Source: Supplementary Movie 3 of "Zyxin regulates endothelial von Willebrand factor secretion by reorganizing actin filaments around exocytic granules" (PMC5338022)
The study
The authors film living human umbilical vein endothelial cells (HUVECs) by high-NA TIRF-SIM, a super-resolution method that images close to the plasma membrane (about 84 nm resolution). They study cortical actin and the secretion of Weibel-Palade bodies (WPBs), granules that store von Willebrand factor.

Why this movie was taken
It follows one WPB at close range in a cell stimulated with forskolin, which raises cAMP and induces secretion; the caption mentions no knockdown. Left panel: GFP-Lifeact, which labels actin filaments (grey). Middle: mCherry-PSL-lum, the luminal part of P-selectin, a marker of WPB content (grey). Right: merge, Lifeact green and PSL-lum magenta. Frames are 3 s apart; the printed clock runs from 00:00 to 02:12 (min:s). Imaging began about 5 min after stimulation. Any arrows were added by the authors. Scale bar 0.5 µm.

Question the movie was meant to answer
How do the granule's shape, position and signal change over time, and what, if anything, do nearby actin filaments do?

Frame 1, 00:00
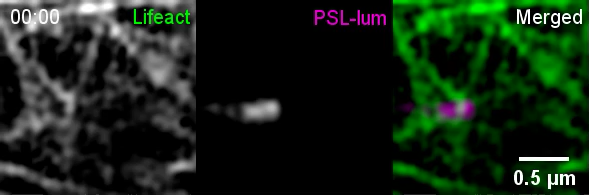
A human endothelial cell is holding a Weibel-Palade body (WPB) in its cortical actin, close enough to the plasma membrane to be lit by TIRF. WPBs are elongated because von Willebrand factor is packed inside them as parallel tubules. After fusion, these unfurl into strings that capture platelets. In other work, Rab27a, MyRIP and myosin Va tether WPBs to cortical actin, so actin can restrain granules, yet actomyosin can also assemble around fused granules and help expel their cargo. Forskolin raises cAMP and promotes secretion, and the movie asks which of these roles the filaments here play.

The granule still looks stored: PSL-lum fills a compact rod about 0.4 µm long, with a fainter tail extending it at one end. The tail may be a part of the granule tilted deeper into the cell, where the evanescent light is weaker, or separate material. Lifeact shows an open meshwork bordered by thicker bundles. Two filaments converge on the rod, and actin signal crosses it near the end opposite the tail, consistent with tethering, though overlap alone cannot prove attachment. No actin ring or coat encloses it. Rounding followed by loss of PSL-lum would suggest fusion and release; dimming alone could also mean retreat from the membrane.

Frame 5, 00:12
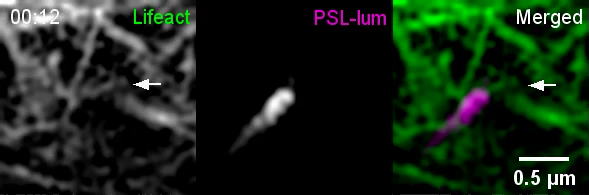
The WPB pivots within the cortex while staying an elongated, unfused granule, and it probably settles closer to the plasma membrane as it does so. It turns by about 40° in 12 s, slowly at first and most sharply after 00:09. The faint tail swings with the rod and becomes continuous with it, so it is most likely the granule's own dimmer end. Total PSL-lum rises about 1.6-fold while Lifeact in the surrounding mesh does not, which fits the granule moving deeper into the evanescent field rather than a change of focus. The tail sweeps about 0.4 µm and the bright end only about 0.2 µm, as expected if the bright end is held more firmly; in other work, a WPB can stay anchored by one tip while its tail swings around it [PMC9167223].

Thin Lifeact strands bridge the bright end and the neighbouring meshwork by 00:06. At 00:09 one faint strand runs from that end toward the authors' arrow; by 00:12 it looks shorter or broken as the granule tip comes closer to the arrow. The filament may be guiding or pulling the granule, perhaps through myosin Va, but cortical remodelling could turn it too. No actin coat encloses the granule, so nothing suggests release yet.

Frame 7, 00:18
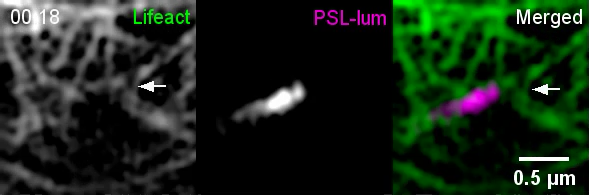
The WPB now swings back, undoing about half of its earlier turn, so it is rocking in the cortex rather than rotating steadily. It reverses by roughly 20-25° in 6 s and comes to lie more nearly parallel to the actin band along its flank. The tail again sweeps farther (about 0.3 µm) than the bright tip (about 0.1 µm), so the tip region still behaves as the better-held end, while the tip itself edges toward the arrow.

The strand reaching toward the arrow is still visible at 00:15 and joins a thicker, knotted band by 00:18, so the earlier impression that it was breaking was probably flicker. Several parallel filaments now descend onto this band beside the granule, while the opposite flank stays actin-poor. Back-and-forth swinging fits a flexible tether, or filaments pulling in turn, better than steady motor transport along one track, but the meshwork may simply be remodelling and carrying the granule with it.

The core of the granule keeps brightening, probably because it lies closer to the membrane. The beaded tail and notched tip are fleeting, and nothing yet suggests fusion.

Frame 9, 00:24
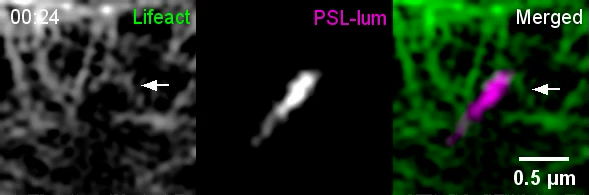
The WPB rocks again in its first direction and shifts bodily toward the arrow, so its contact with the flanking actin band looks transient or flexible rather than a fixed dock. It turns about 20-25° by 00:21, then only about 5° more by 00:24. Both ends move by similar amounts (roughly 0.2-0.25 µm) and the whole granule is displaced by about 0.15 µm, so it pivots nearer its middle while travelling. My earlier reading that the tip is the better-held end no longer fits.

The band loses its straight course. By 00:21 it arches across the granule's leading end toward the arrow, and by 00:24 it is more broken, while a descending filament reaches close to the granule's flank. Remodelling of the mesh, or motors pulling on several filaments, could produce this rocking; the frames cannot separate the two.

The granule now shows its full length, about 1.0 µm, as its tail brightens, which suggests it is lying flatter against the membrane. Its stiffness, its bright PSL-lum and the absence of an enclosing coat all indicate an unfused granule.

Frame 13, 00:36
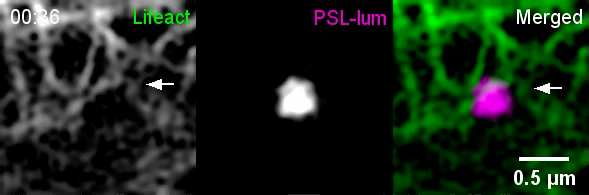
The WPB abruptly collapses from a rod into a rounded body, the first strong sign that it has fused with the plasma membrane. From 00:24 to 00:33 it nearly stops pivoting, keeps its roughly 1.0 µm length and brightens further, reaching about 2.7 times its starting PSL-lum signal, as expected of a granule settling against the membrane. By 00:36, one frame later, both ends have drawn in and PSL-lum fills an irregular, rounded body about 0.45-0.5 µm across, centred where the rod's signal was centred. Tilting could shorten the rod but would not make it this much wider.

In other work, the rod collapses within 30-200 ms of pore opening, as its von Willebrand factor tubules disorder, and alkalinising the lumen is enough to round it [PMC4169479]. Rounding therefore reports lost internal order rather than the pore itself, and pH was not measured here. Total PSL-lum is unchanged by the collapse, so most of the cargo has not yet escaped.

Lifeact overlaps the granule's leading tip before the collapse and one edge afterwards, where a neighbouring filament loop meets it. The opposite side remains actin-poor and actin around the granule has hardly increased, so no ring or coat has formed.

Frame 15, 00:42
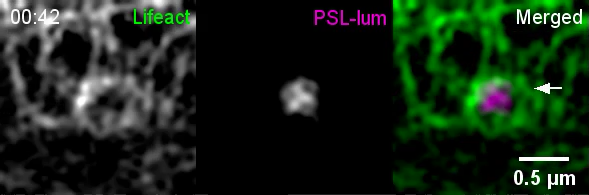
The cell builds an actin ring around the collapsed WPB within one 3 s frame, which supports fusion, and the granule's signal then halves. Lifeact showed only neighbouring filaments at 00:36. By 00:39 it has roughly doubled at the site and outlines a ring about 0.6 µm across on all sides of the PSL-lum body. By 00:42 the ring is much brighter on the flank where a pre-existing filament joins it, while the rest stays patchy. The cell may be recruiting nearby filaments, polymerising new ones, or both; Lifeact cannot tell these apart. In other work, forskolin is among the strong recruiters of such rings [PMC6166140].

PSL-lum first becomes ragged and slightly wider at 00:39, with little loss of total signal, as if the contents were swelling or loosening. Between 00:39 and 00:42 it shrinks and loses about half its signal. Either cargo is escaping or the granule is being lifted away from the membrane, out of the evanescent field; these frames cannot choose between them.

In other work, myosin II contracts such rings to squeeze out von Willebrand factor. The ring here has not visibly tightened, and myosin is unlabelled.

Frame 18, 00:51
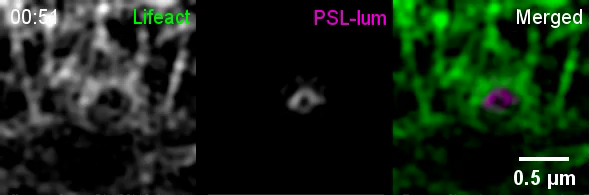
The rounded WPB fades to a dim residue while the cell holds actin around it, and the fading may reflect depth more than release. PSL-lum halves again by 00:45, then stays nearly level to 00:51, at about a fifth of its level just after the collapse. The visible body shrinks to a flattened remnant of roughly 0.4 by 0.28 µm with a dark centre. Bleaching is unlikely, because the signal rose under the same illumination before the collapse. Escape through a pore is possible. However, in this study's zyxin-knockdown recording a granule rounded up without gaining actin and stayed bright for about 90 s, so rounding alone need not empty a granule; the actin built here may be lifting it off the membrane. The hollow may be real, but super-resolution reconstruction of so weak a signal can create such holes.

The actin enclosure is being rebuilt rather than tightened. Its bright flank resolves into a filament bundle running into the mesh at 00:45 and shortens by 00:48. By 00:51 the ring is more even along its sides but has opened on the actin-poor side. Its width stays near 0.6 µm throughout, so the signal falls without visible constriction.

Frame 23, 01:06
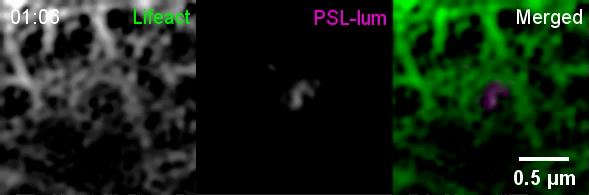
The rounded WPB now holds a dim, fairly steady residue, while the actin around it loosens into the general mesh. From 00:51 to 01:03 PSL-lum changes little, then falls to its lowest level at 01:06, a single-frame drop that may be fluctuation in so weak a signal. The residue stays within about 0.1 µm of its place as a patch about 0.3-0.4 µm across. Its outline changes every frame, from lobed to split to hooked, so the hollow at 00:51 was probably noise or a fleeting arrangement rather than cargo lining the wall. The residue may be von Willebrand factor still condensed or tangled at a pore, with PSL-lum trapped in it, or only the nearest part of a fuller granule lying deeper in the cell.

The ring of 00:51 does not last. By 00:54 Lifeact shows mainly strands along the previously actin-rich flank, which meet at a bright node by 01:00 and then fade. At 01:06 a faint, incomplete arc about 0.6-0.7 µm across borders the residue. Actin at the site drops from about 2.4 to 1.6 times the surrounding level. The cell is therefore turning this actin over within seconds, and the arc widens slightly rather than constricting.

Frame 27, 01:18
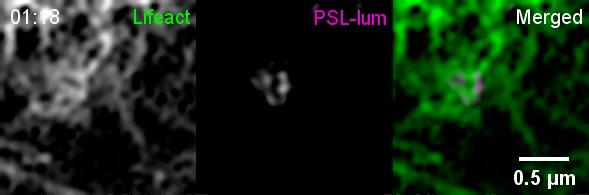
The cell begins a second, stronger gathering of actin at the rounded WPB, and the dim residue shifts about 0.3 µm through the cortex into it, mostly after 01:12. PSL-lum rises back by 01:18 to about its 00:51 level. Since the granule is unlikely to have gained cargo, the 01:06 minimum was probably depth or fluctuation rather than loss.

The loosening of actin at 01:06 was temporary. Lifeact shows a diffuse mesh by 01:12, then a dense patch by 01:15 that covers the residue itself as well as extending to all sides of it, most strongly on its leading side. A bright filament loop joins this patch by 01:18. Actin at the site climbs from about 1.6 to 2.7 times the surrounding level, matching the first ring. The surrounding mesh does not shift as a whole by more than about 0.03 µm, so field drift is an unlikely cause. Actomyosin may be pulling the granule, or remodelling cortex may be carrying it; myosin is unlabelled.

This is a covering patch rather than a ring with an open centre, as if actin now lay between the granule and the membrane. The residue changes from a small ring at 01:09 to a branched body and then an open loop; this recurring hollow makes my dismissal of it as noise less secure.

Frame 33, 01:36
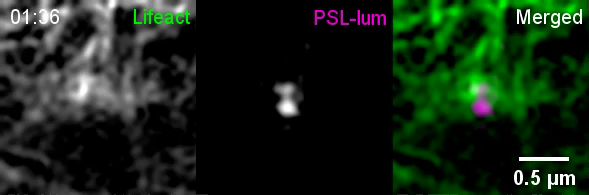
The cell concentrates more actin over the rounded WPB than at any earlier time and holds it there, and the dim residue then abruptly brightens in the last 3 s. Actin at the site climbs to almost four times the surrounding level by 01:27, above the first ring, and is still near that level at 01:36. Until 01:33 it forms a cloud about 0.8 µm wide that overlies the residue and surrounds it on all sides. Within it, a short bright bar condenses by 01:27, softens by 01:30 and re-forms as brighter strands by 01:33 and a spot by 01:36. The neighbouring filament loop persists but changes shape.

From 01:21 to 01:33 PSL-lum remains a small patch of changing shape and drifts back by roughly 0.15 µm. By 01:36 its signal doubles and it becomes two-lobed, with the brighter lobe protruding past the edge of the cloud on the actin-poor side and the bright Lifeact spot beside the other lobe.

The granule is unlikely to have regained cargo, so PSL-lum has probably moved closer to the coverslip. Actin could have pushed retained cargo toward or through a pore, or the granule could be escaping its cover at a weak edge; another PSL-lum-containing carrier could also have arrived. No closed contracting ring forms and force is not measured.

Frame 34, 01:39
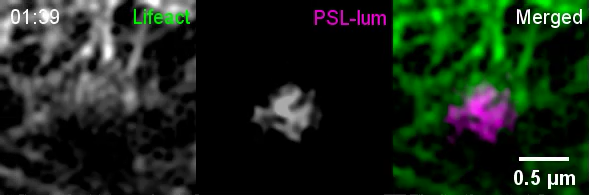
The WPB now bursts outward, the clearest sign of cargo release in the movie, as the actin over it breaks up. Within 3 s, PSL-lum changes from a compact two-lobed body about 0.4 µm long into a ragged, lobed patch roughly 0.7 by 0.6 µm, with its brightest spot dimmer and most of the spread toward the actin-poor side. Cargo escaping through the pore, with von Willebrand factor swelling at the surface, would produce this spread; a granule flattening into the plasma membrane could contribute.

Lifeact at the site falls in the same 3 s from about 3.7 to 2.3 times the surrounding level. The bright spot beside the upper lobe disperses into a haze, while filaments still end at the patch's edge. The actin may have pushed cargo out before disassembling, or its disassembly may have removed a barrier; one frame cannot order the two.

Total PSL-lum more than doubles from 01:36 and returns to roughly four-fifths of its level just after the collapse. Most of the cargo was therefore probably retained through the dim period, hidden deeper in the cell, unless a second carrier supplied it. The collapse at 00:36 may have been a narrow-pore opening, or even reshaping before fusion.

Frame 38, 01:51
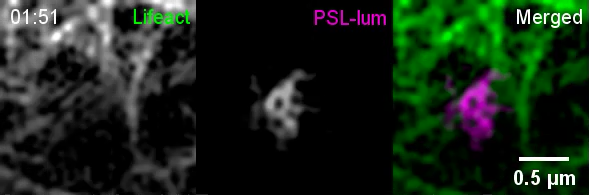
The WPB's outward burst stops within one frame, and its cargo then rearranges in place instead of dispersing. PSL-lum breaks into a star of bright lobes by 01:42 and knits together by 01:45. It then narrows, leaving by 01:51 a perforated core about 0.4 µm wide within a patch about 0.8 µm long, with faint wisps. Total signal drops by only about a tenth from 01:39. Freely dissolved PSL-lum would diffuse away in well under a second, so much of it is probably trapped in swollen von Willebrand factor, perhaps also confined in the narrow cleft between cell and coverslip, or still inside a distorted fused granule. In a companion recording from this study, PSL-lum spread and vanished within about 6 s while a round patch of von Willebrand factor stayed, so such prolonged retention is not the rule. The wisps could be unfurling strands, but signal this weak can acquire such texture in reconstruction. The spread therefore shows sudden exposure or expansion, while complete escape is not shown.

The cell keeps withdrawing the Lifeact haze, a loss that began with the burst: actin at the site falls from about 2.3 to 1.7 times the surroundings by 01:42 and to the surrounding level by 01:51, and no ring re-forms. A filament lengthens alongside but stays about 0.3 µm from the core, so continued squeezing looks unlikely.

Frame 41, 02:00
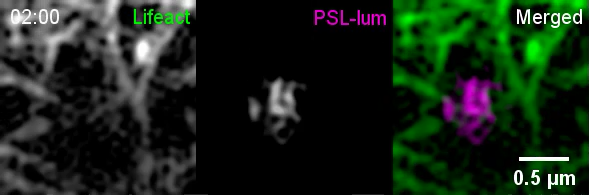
The WPB's exposed cargo stays put, losing about a fifth of its signal by 01:54 and then almost none, so release has settled into a persistent, loosely held deposit rather than another burst. PSL-lum breaks into a bright block with satellite specks at 01:54, then forms a more even patch at 01:57. By 02:00 it has shortened from about 0.8 to 0.7 µm, with two bright strips, a faint loop and a separate lobe on one flank. The lobe was joined to the patch at 01:57, so it may be cargo coming away, or its link may simply have become too faint to display. Slow escape from tangled von Willebrand factor would fit, but so would a fused granule changing shape.

The cell leaves this site poorer in actin than its surroundings while reorganising the nearby cortex. On one side a second filament meets the existing one in a Y by 01:57, still about 0.3 µm from the core; a compact, bright actin node builds up between the arms of the Y by 02:00. An oblique bundle ends near the separate lobe by 02:00. No ring encloses the cargo, so these changes look more like cortical repair or routine turnover than squeezing.

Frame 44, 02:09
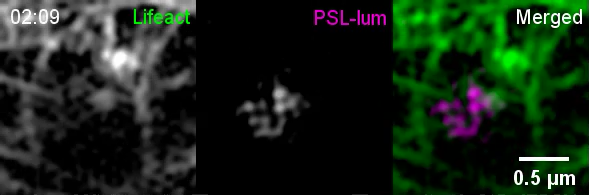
The WPB's cargo keeps rearranging in place, while the cell assembles a small actin patch against one flank. The lobe that looked detached at 02:00 is joined to the deposit again at 02:03, so its link had probably just been too faint to display. Total PSL-lum falls by about a fifth by 02:03 and then holds. It forms a perforated patch with one bright peak by 02:06, and by 02:09 it is beaded and wider (about 0.7 µm). Tangled von Willebrand factor opening in small steps would fit, though the fine loops may partly reflect reconstruction of weak signal.

Lifeact is diffuse beside the deposit at 02:03, condenses into a spot about 0.2 µm across by 02:06, where PSL-lum hooks around it, and persists at 02:09. Meanwhile, the brighter actin node nearby moves roughly 0.25 µm toward the site and enlarges. The cell may be starting cortical repair, membrane retrieval or another one-sided push, but no ring forms and the cargo does not surge outward.

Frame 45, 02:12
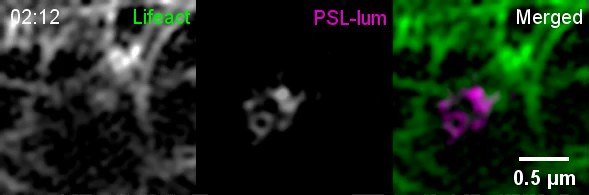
The cell ends the movie with the WPB's cargo still at its release site, as a loosely knit deposit that is neither dispersing nor being squeezed out. PSL-lum redistributes into a bright lobe beside the small actin spot and a dimmer meshwork with a loop about 0.2 µm across; its total signal and overall extent hardly change. Such frame-to-frame rearrangement fits tangled von Willebrand factor with trapped PSL-lum, or an incompletely emptied fused granule. The loop could be real, but is near the limit of what so weak a signal can support.

The small Lifeact spot on the deposit's flank persists, only about a tenth dimmer than at 02:09, while the neighbouring bright node splits into lobes without much loss of signal. It may be early repair, membrane retrieval or ordinary turnover; the movie ends too soon to tell.

Overall, the cell gathered actin at this granule twice: as a ring within seconds of the collapse, and as a stronger covering cloud that peaked before the outward burst and broke up with it. That order fits actin first holding the granule and helping to expel its cargo, but force and myosin were not observed.

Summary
Endothelial cells store von Willebrand factor as ordered tubules that keep WPBs rod-shaped; in other work, cortical actin both tethers these granules and helps expel their cargo. Here the WPB began as a stiff rod among cortical filaments. It rocked back and forth from 00:00 to 00:24, then nearly stopped, and brightened about 2.7-fold by 00:33, probably by settling against the membrane. Between 00:33 and 00:36 it collapsed into a bright, rounded body about 0.45-0.5 µm across without losing PSL-lum signal, probably because a fusion pore opened and the tubules disordered. Actin ringed it by 00:39, and PSL-lum then fell to about a fifth by 00:45-00:51. The ring opened and loosened by 01:06 without visibly tightening. From 01:15 the cell gathered a second, denser actin cloud over the granule, which peaked at almost four times the surrounding level from 01:27 to 01:36. The residue brightened at 01:36 and spread abruptly at 01:39 to about 0.7 by 0.6 µm, recovering roughly four-fifths of the post-collapse signal, so most cargo had probably been retained out of view. The actin cloud broke up with the spread and was gone by 01:51. A loose PSL-lum deposit remained at 02:12, so cargo had not fully dispersed.

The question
The movie answers this partly. The descriptive sequence is clear: the WPB is a rocking, brightening rod (00:00-00:33), a rounded body (00:36-00:39), a dim residue that shifts about 0.3 µm and partly returns (00:45-01:33), and a spread, perforated deposit (01:39-02:12). Filaments contact the rod before collapse, ring the rounded body after it (00:39-00:51), cover it densely before the spread (01:15-01:36), and recede as it spreads. The cause is less clear. Contact does not prove tethering, and actin timing does not prove squeezing. PSL-lum brightness mixes cargo amount with depth, so neither the exact fusion time nor the amount released can be read from it.

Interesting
First, collapse and outward spread are 63 s apart, and the signal in between largely comes back. This study's recording with labelled von Willebrand factor shows the same order: both cargoes dim together after collapse, then von Willebrand factor bursts out about 70 s later. A granule held off the membrane, perhaps with a narrow pore, explains this better than early emptying; rounding before fusion, or a second carrier here, remains possible. My confidence in two steps is fairly high, in the mechanism moderate. A luminal pH sensor with a membrane-impermeant external dye would time pore opening and widening.

Second, actin assembles only after rounding, peaks just before the spread and breaks up with it. In the zyxin-knockdown recording a granule also rounded, but gained no actin and showed no outward spread; it stayed bright for about 90 s and then faded slowly. So actin is probably not needed for the collapse, and may drive both the retreat and the final expulsion; single granules cannot settle this, and force is speculative. Imaging myosin II, then acutely inhibiting myosin or actin assembly across many granules, would test it.

Third, PSL-lum remains in place for over 30 s after spreading, whereas in the recording with labelled von Willebrand factor it cleared within about 6 s. Trapping in tangled von Willebrand factor or in the cleft under the cell is plausible, but retention in a distorted granule fits too; my confidence is low to moderate. Surface antibody against von Willebrand factor, with and without flow, would distinguish them.

